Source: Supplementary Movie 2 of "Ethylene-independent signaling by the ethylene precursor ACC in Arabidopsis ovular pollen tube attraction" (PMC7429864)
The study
The authors ask whether ACC, the amino acid from which plants make the hormone ethylene, has any role of its own in Arabidopsis thaliana reproduction. They study seed set, pollen tube guidance, ion currents and calcium in ovules.

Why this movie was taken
It is the antagonist-treated counterpart of Movie 1 (ACC alone). Ovules of the ethylene-insensitive mutant ein2-5 express the cytosolic calcium sensor GCaMP3 (brighter when calcium rises). They were cut from pistils 24 h after emasculation and laid on a thin layer of agar medium. They were treated for 10 min with 50 µM CNQX, an antagonist of animal ionotropic glutamate receptors also used against plant glutamate receptor-like channels, and then given 500 µM ACC. Single greyscale fluorescence view, unprocessed, showing two ovules; one frame every 10 s, 60 frames (about 10 min), made to play at 7 frames per second. The microscope was refocused right after liquid was added. No clock or scale bar; the exact moment of ACC addition relative to the first frame is not marked.

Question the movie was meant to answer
What does calcium do over time, and where, in ovules given ACC after CNQX?

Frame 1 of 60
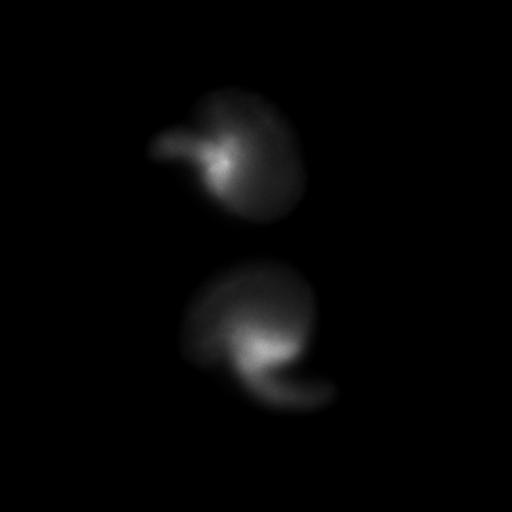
Each of these two ovules is a curved body on a stalk, the funiculus, which tethered it to the placenta before dissection. Two integuments enclose the embryo sac, leaving a narrow opening, the micropyle, close to the funiculus. In a pistil, synergids beside that opening secrete peptides such as LUREs that guide the pollen tube in; surrounding maternal sporophytic tissue may contribute signals too. Emasculation means these ovules are mature and unfertilised.

Because ein2-5 blocks canonical ethylene signalling, a calcium response here would point to ACC itself acting rather than ethylene made from it. One candidate route is calcium entry through glutamate receptor-like channels, which amino acids can gate. CNQX should reduce a response that depends on them, though its specificity in plants is imperfect.

At this first time point, GCaMP3 signal is already uneven: strongest where the funiculus meets the concave side of each body, weaker along the stalk, and faint over the rounded integuments. That could be higher resting calcium, more sensor or thicker tissue, or an early response, since the moment of ACC addition is unmarked. Widefield blur prevents assigning the bright zone to chalaza, micropylar integument or embryo sac cells. It is therefore a starting reference for each ovule, not a proven pre-ACC baseline.

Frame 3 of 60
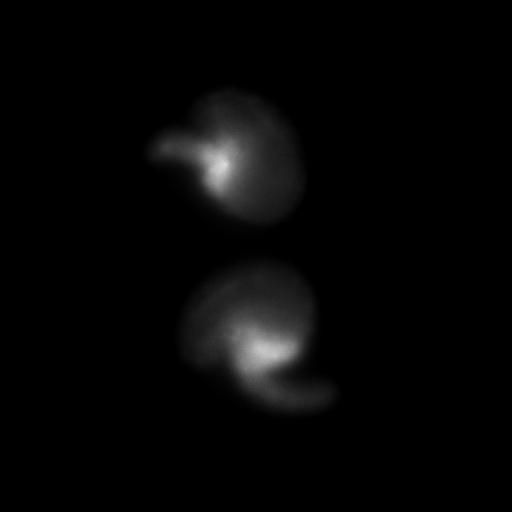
Cytosolic calcium may be beginning to rise in both ovules, but the change so far is spread through whole ovules rather than confined to one zone. Over about 20 s, GCaMP3 signal climbs by roughly 15% where each funiculus joins the body, and the much fainter rounded integuments gain about as much in proportion, 12 to 13%. No front travels across either ovule. Many cells gaining calcium together would look like this, yet so would the ovules settling into focus, since both brighten at once and shift very slightly.

In the upper ovule the outer part of the funiculus also develops a small brighter patch. That end was cut during dissection, so damaged cells or easier entry of the added solution could explain it; the stalk also moves a little, and the lower stalk shows no equally clear patch.

If ACC has already arrived and the rise is real, CNQX has not abolished the response, either because its block is incomplete or because calcium enters by another route or leaves internal stores. Touch or osmotic shock from the liquid could do the same.

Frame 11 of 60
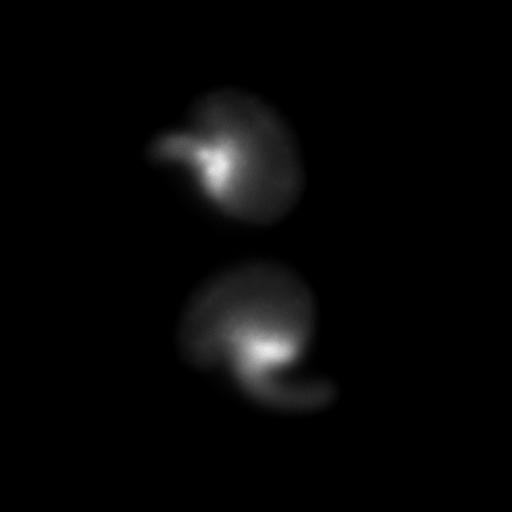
Calcium probably keeps climbing in both ovules, slowly and without a spike, and the upper funiculus next to the body now joins in. Over about 80 s, GCaMP3 gains about 15% in the upper junction zone, where the funiculus joins the concave side, and more where the stalk enters: the stretch beside the body brightens by about a quarter, while the outer stalk stays level. A small extra patch appears late at this entry, so some cells there may respond after their neighbours. In the lower ovule, the gain concentrates in the lobe facing the fold of the funiculus, and its stalk does not rise. The rounded integuments stay faint but creep up by 7 to 9%.

A sustained climb suggests that calcium influx or release slightly outpaces removal by pumps. In excised Arabidopsis root tips, adding liquid alone gives a rapid, single calcium transient (PMC7570281), so a simple touch response now fits less well; osmotic change or focus drift remains possible. The patch in the outer upper funiculus largely faded within about 10 s, which weakens the idea of continuing wound entry. If ACC drives this rise, CNQX leaves part of it intact; how much it suppresses needs the ACC-alone movie.

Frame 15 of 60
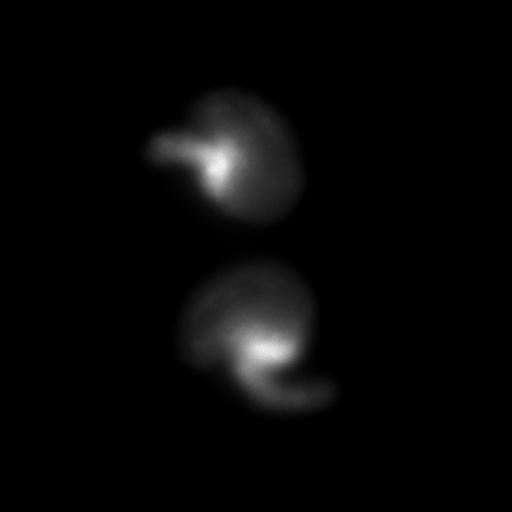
Calcium probably now rises in both funiculi, while the upper junction zone comes close to a plateau and the lower one keeps climbing. In the upper stalk, the stretch beside the body was already brightening; from about 20 s into this interval the middle and the cut end follow, almost together. In the lower ovule, the bend and the middle of the stalk brighten together over the last 20 s, and the outer end hardly changes. This order hints at spread outward from the body, but 10 s sampling and only two stalks cannot separate a travelling signal from cells responding with different delays.

The rounded integuments stay faint, yet in the lower ovule one compact spot, in the flank beyond the junction zone, lights up from one frame to the next and then fades over tens of seconds. A few integument cells probably had a brief calcium rise. In the upper ovule, the small patch at the stalk's entry fades as the core stays bright, so those cells may have had a short transient within a more sustained response.

The upper cut end brightening again keeps wound entry possible there, but it does not readily explain the lower bend and middle, which lie away from the cut end. Vascular or surrounding funiculus cells could be responding; blur hides which.

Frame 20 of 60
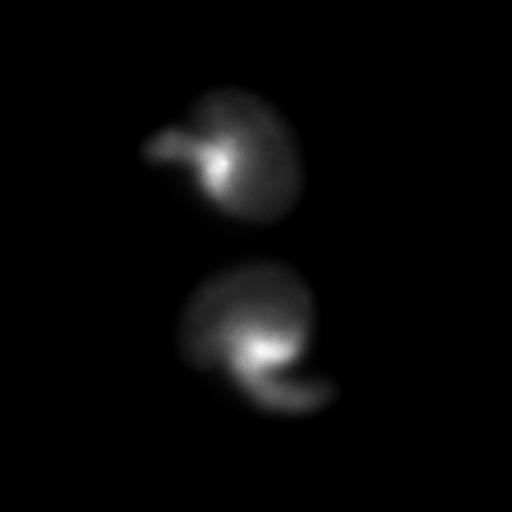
A wave of raised calcium probably travels down each funiculus, away from the body and toward the cut end. In the lower ovule, GCaMP3 brightens at the bend and the middle of the stalk almost together, and the outer part follows about 20 s later, while the stretch nearest the body dims again by about a tenth. In the upper ovule, the outer stalk likewise brightens as the stretch next to the body loses about a fifth of its signal.

This strengthens the earlier hint of outward spread and weakens calcium entry at the cut ends as the source. Rise spreading outward, with recovery starting nearest the body, suggests that cells relay the signal, perhaps through plasmodesmata or a released messenger, while pumps clear calcium behind it. Slow diffusion of the added solution, or staggered cell delays, could look similar; a focus change alone fits poorly.

The junction zone behaves differently: it stays high in the upper ovule and rises further in the lower, mostly on the side next to the bend, so its response is sustained. The rounded integuments remain faint but have drifted upward again, more in the lower ovule. CNQX therefore has not prevented propagation, if ACC is the trigger.

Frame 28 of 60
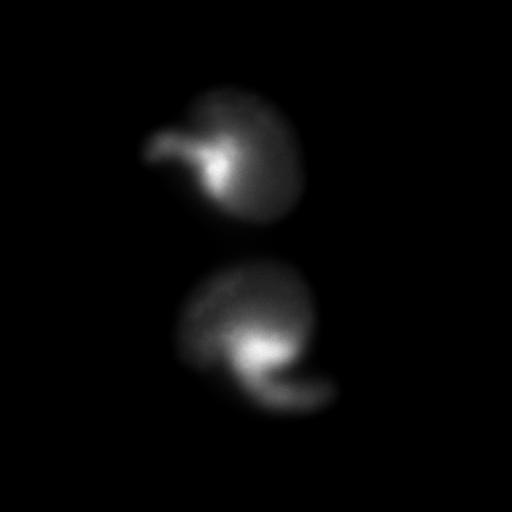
Calcium stays high where each funiculus joins the body, and it is also raised in the lower ovule's integuments, which now stand about half above their first level. That gain continues while the junction zone beside them has levelled off, so scattered light from the bright zone cannot easily explain it. Within the integument, a streak brightens over the last 20 to 30 s, probably a file of cells adding a short rise of its own; focus could contribute.

In the lower ovule, the bright zone widens toward the bend of the funiculus as the lobe facing the fold weakens slightly. Sustained tissue calcium could thus be an average of cells rising and falling out of step, though blur hides single cells.

The upper ovule drops by about 10% within a single 10 s step and recovers over the next 20 to 30 s. Core, stalk and integuments all dim at once while the other ovule is unchanged, so a slight movement out of focus is likelier than all its cells losing calcium together. Its funiculus then brightens beyond its previous level, near the body first and farther out next, which may be a second, weaker pulse. The lower stalk shows no second wave. If ACC drives this, CNQX has not stopped prolonged signalling.

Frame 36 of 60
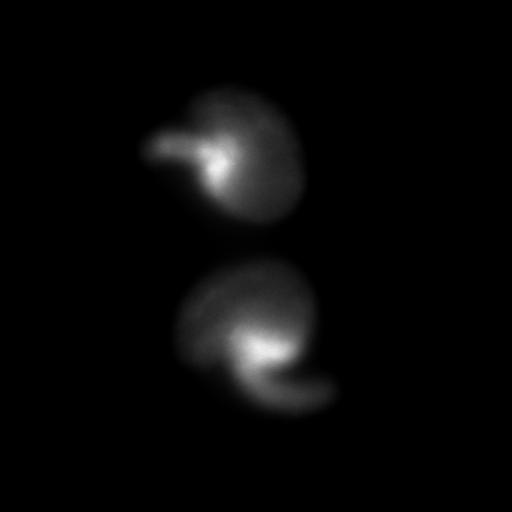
Calcium in the upper ovule reaches its highest level and then begins to fall, while the lower ovule undergoes a slow, patchy loss. In the upper ovule, GCaMP3 in the junction zone climbs a little further over the first 20 to 50 s, to about one and a half times its first level, and turns down only in the last 30 s, mainly at the core's edge away from the stalk. In the lower ovule, signal dims first on the side next to the funiculus's bend, so high calcium draws back to the lobe facing the fold, and the stalk weakens too. Pumps may now be catching up with influx or release in some cells while others remain active; bleaching alone would not readily produce such uneven dimming.

The lower integument's streak contracts to a small spot and fades within about 30 s, but the integuments around it keep their raised level. The streak was brief; the background rise is not. The upper integuments also peak in this interval, close in time with their core, so some of their gain may be out-of-focus light.

The upper stalk brightens, holds for about 50 s and weakens again. It also changes its bend, so the suggested second pulse stays uncertain. Neither funiculus shows a new, clearly directional wave.

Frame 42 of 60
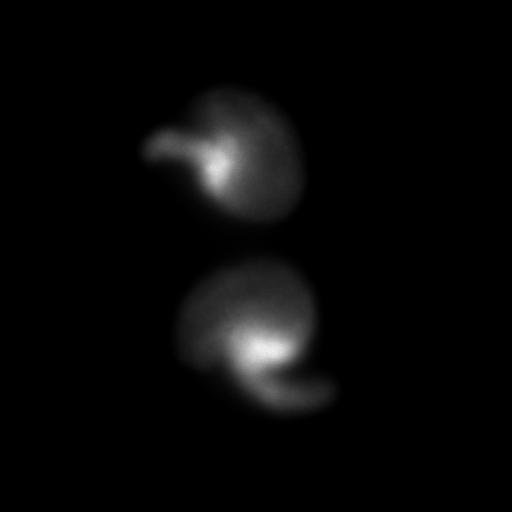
The two ovules now diverge: calcium probably keeps recovering in the upper one, while the lower one holds its high level. In the upper ovule, GCaMP3 in the junction zone dims gradually by about a tenth over 60 s. The shoulder where the stalk enters loses signal early, leaving a smaller, weaker core on the concave side, and the stalk dims too. Its cells are probably exporting or storing calcium faster than it enters.

In the lower ovule, the lobe facing the fold stays bright and the high zone spreads slightly back toward the bend, so the patchy loss has stalled there rather than continued. Because both ovules share the same light and solution, bleaching alone cannot easily explain the difference; local ACC or CNQX exposure, tissue condition or focus could.

The lower stalk brightens slightly again, just beyond the bend about 40 s in and farther along by the end. This could be the start of a weak second outward pulse, far smaller than the first wave, but the stalk shifts a little at the same moment. The upper stalk bends again as it dims. The rounded integuments remain faint yet above their first level, most steadily in the lower ovule. Any ACC response surviving CNQX is therefore prolonged but varies between ovules.

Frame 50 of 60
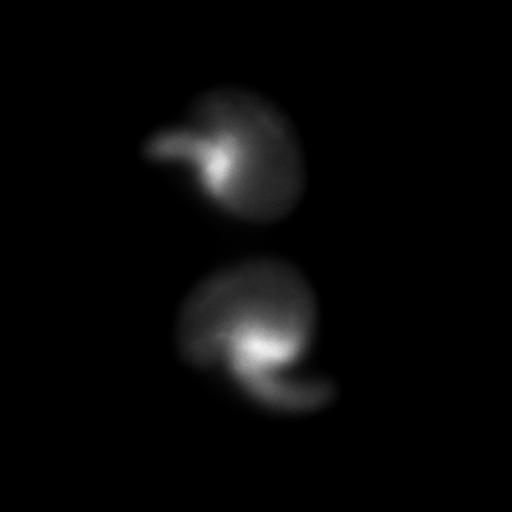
Calcium stays high in both junction zones, and in the lower ovule the most active cells probably change again. Over about 80 s, its GCaMP3 peak shifts from the lobe facing the funiculus's fold toward the inner side of the zone, with little loss overall. This supports unsynchronised cells sustaining the regional response. In the upper ovule, the core dims only slightly, so its recovery has slowed rather than continued steadily to rest.

The lower integuments again give brief local signals on top of their raised level. Two small patches appear about 40 s in and fade over tens of seconds, in the same two places that lit up earlier: the spot in the flank beyond the junction zone and the far part of the outer streak. Thin streaks follow, one beside the junction zone and one along the outer curve. Return to the same sites suggests a few cells that fire repeatedly, minutes apart, rather than a signal relayed to new ones; both appear together, so a focus change could contribute.

The slight brightening of the lower stalk reaches its outer half within 30 s and then fades, as a weak outward pulse would. The upper stalk brightens in its outer and middle parts for a few frames and falls back, with no clear direction. If ACC is the trigger, signalling persists minutes after onset despite CNQX.

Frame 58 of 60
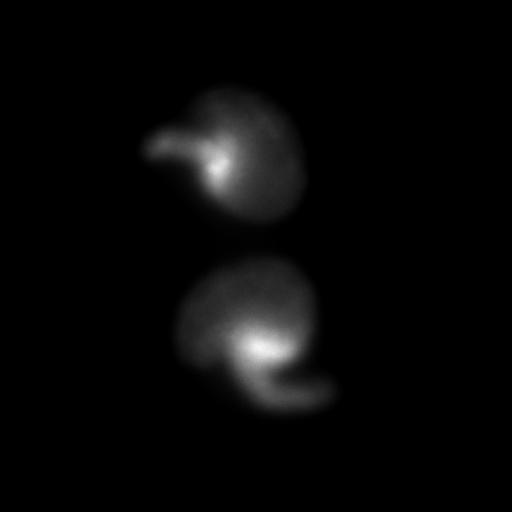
Calcium stays raised in both junction zones almost to the end of the recording, with small local rises still occurring inside them. In the lower ovule, a compact GCaMP3 peak sharpens on the inner side of the zone about 40 s in, then softens over the next 30 to 40 s into the still-bright surroundings. A few cells probably released or admitted calcium briefly on top of a sustained level. In the upper ovule, the high zone narrows slightly around its core without returning to its starting level, so removal and supply remain nearly balanced.

The lower integument's streaks fade within about 40 s and no advancing front follows, which favours brief local signals, or cells passing through focus, over a spreading integument wave. Neither funiculus repeats the early outward wave.

If ACC is the trigger, CNQX leaves a prolonged regional response. Whether it is smaller than with ACC alone cannot be judged here, and persistence could also reflect continuing osmotic or dissection stress.

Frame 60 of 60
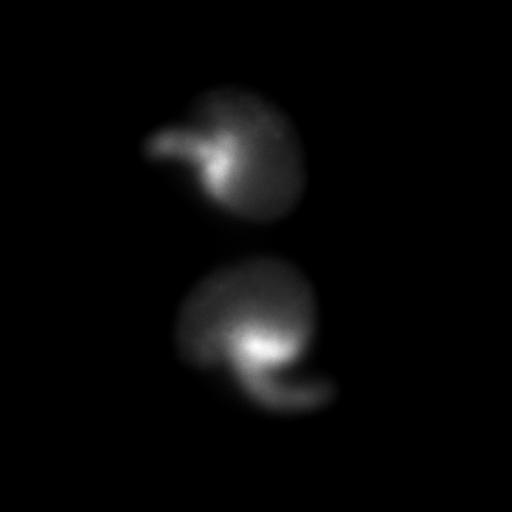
Calcium remains raised in both junction zones as the recording ends, and only its distribution within them still shifts. In the upper ovule, the compact GCaMP3 peak softens over 20 s while the surrounding zone stays bright, so a few cells are probably clearing calcium as their neighbours hold theirs. In the lower ovule, the inner side of the zone edges up slightly. The funiculi and rounded integuments show no clear new signal.

Over about 10 min, then, these ovules show a slow rise to only about 1.4 to 1.5 times the first frame, one probable strong outward wave along each funiculus, and a long plateau from which only the upper ovule partly recovers. The integuments rise in similar proportion, though they stay faint. In the ACC-alone recording, the brightest zone rises 2.7 to 6.5-fold in three of the four ovules fully in view, and signal floods the rounded bodies; the fourth gains only about 1.4-fold. CNQX thus probably weakens and slows the response without abolishing it, perhaps because of incomplete block, insensitive channels or release from stores. The comparison is unsure: ovules are few, one untreated ovule responded as weakly as these, and a first frame already raised by the liquid would hide part of the rise here.

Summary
In a pistil, each ovule hangs from its funiculus, and tissue beside the nearby micropyle helps guide pollen tubes in. Because these ovules are ein2-5, a response to ACC would not need canonical ethylene signalling. GCaMP3 reports that cytosolic calcium rose slowly where each funiculus joins the concave side of the body, reaching only about 1.4 to 1.5 times its first level: by about 230 s in the lower ovule and about 280 to 320 s in the upper. The first 20 s of brightening affected both ovules throughout, so focus may contribute. From about 100 to 190 s, signal spread outward along the funiculi, then faded near the body; this was probably an outward wave. The lower ovule then held its level to 590 s, while the upper recovered about half of its gain from about 330 s. The rounded integuments stayed faint, yet rose in similar proportion, by about 40 to 60%, with brief local spots and streaks on top. A one-step dimming of the whole upper ovule at 240 s was probably optical. Influx or release therefore roughly matched removal for minutes.

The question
Partly answered. After CNQX, calcium rose most visibly in the funiculus–body junction (compare frames 1, 15 and 28), passed along the funiculi (about frames 11–20), rose faintly in the integuments, and remained above its starting level at frame 60, with partial recovery in the upper ovule (frames 33, 50 and 60). Blur hides which cells respond. In the ACC-alone movie, three of four fully visible ovules rise 2.7 to 6.5-fold in their brightest zone, some with sharp jumps within 10 s, and signal floods the bodies; one gains only about 1.4-fold. The treated ovules are therefore weaker and slower than most untreated ones, which fits partial suppression by CNQX. It is not proof: ovules are few, one untreated ovule was as weak, ACC addition is unmarked, and the first frame here may already be raised. A solution-only control and more ovules are needed to tie the remaining rise to ACC.

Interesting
First, the funiculi probably carry calcium signals away from the ovule body (about 100–190 s), with perhaps a much weaker repeat in the lower stalk (frames 39–45). The funiculus is the path pollen tubes follow to the micropyle (PMC11169409), so such a signal could let an ovule influence it or the placenta. Confidence is moderate for the first wave and low for the repeat: there are two stalks, and solution diffusion, movement or staggered delays could look similar. Faster confocal imaging with local ACC delivery, and blocking plasmodesmata, would test this.

Second, the junction plateau may hide cells firing out of phase, since the lower ovule's peak moves while the region stays bright (frames 28–60). Confidence is low to moderate, because focus may shift. Single-cell confocal or light-sheet imaging with a ratiometric calcium sensor would separate these.

Third, two small sites in the lower integuments light up briefly more than once: one at frames 12 and 46, the other near frames 26–29 and again at 46–47. They may be cells that spike repeatedly, minutes apart. Confidence is low to moderate: a fixed site argues against random noise, but cells may pass through focus. Z-stacks with a calcium-insensitive reference protein, with and without ACC, would decide whether they are real and ACC-dependent.

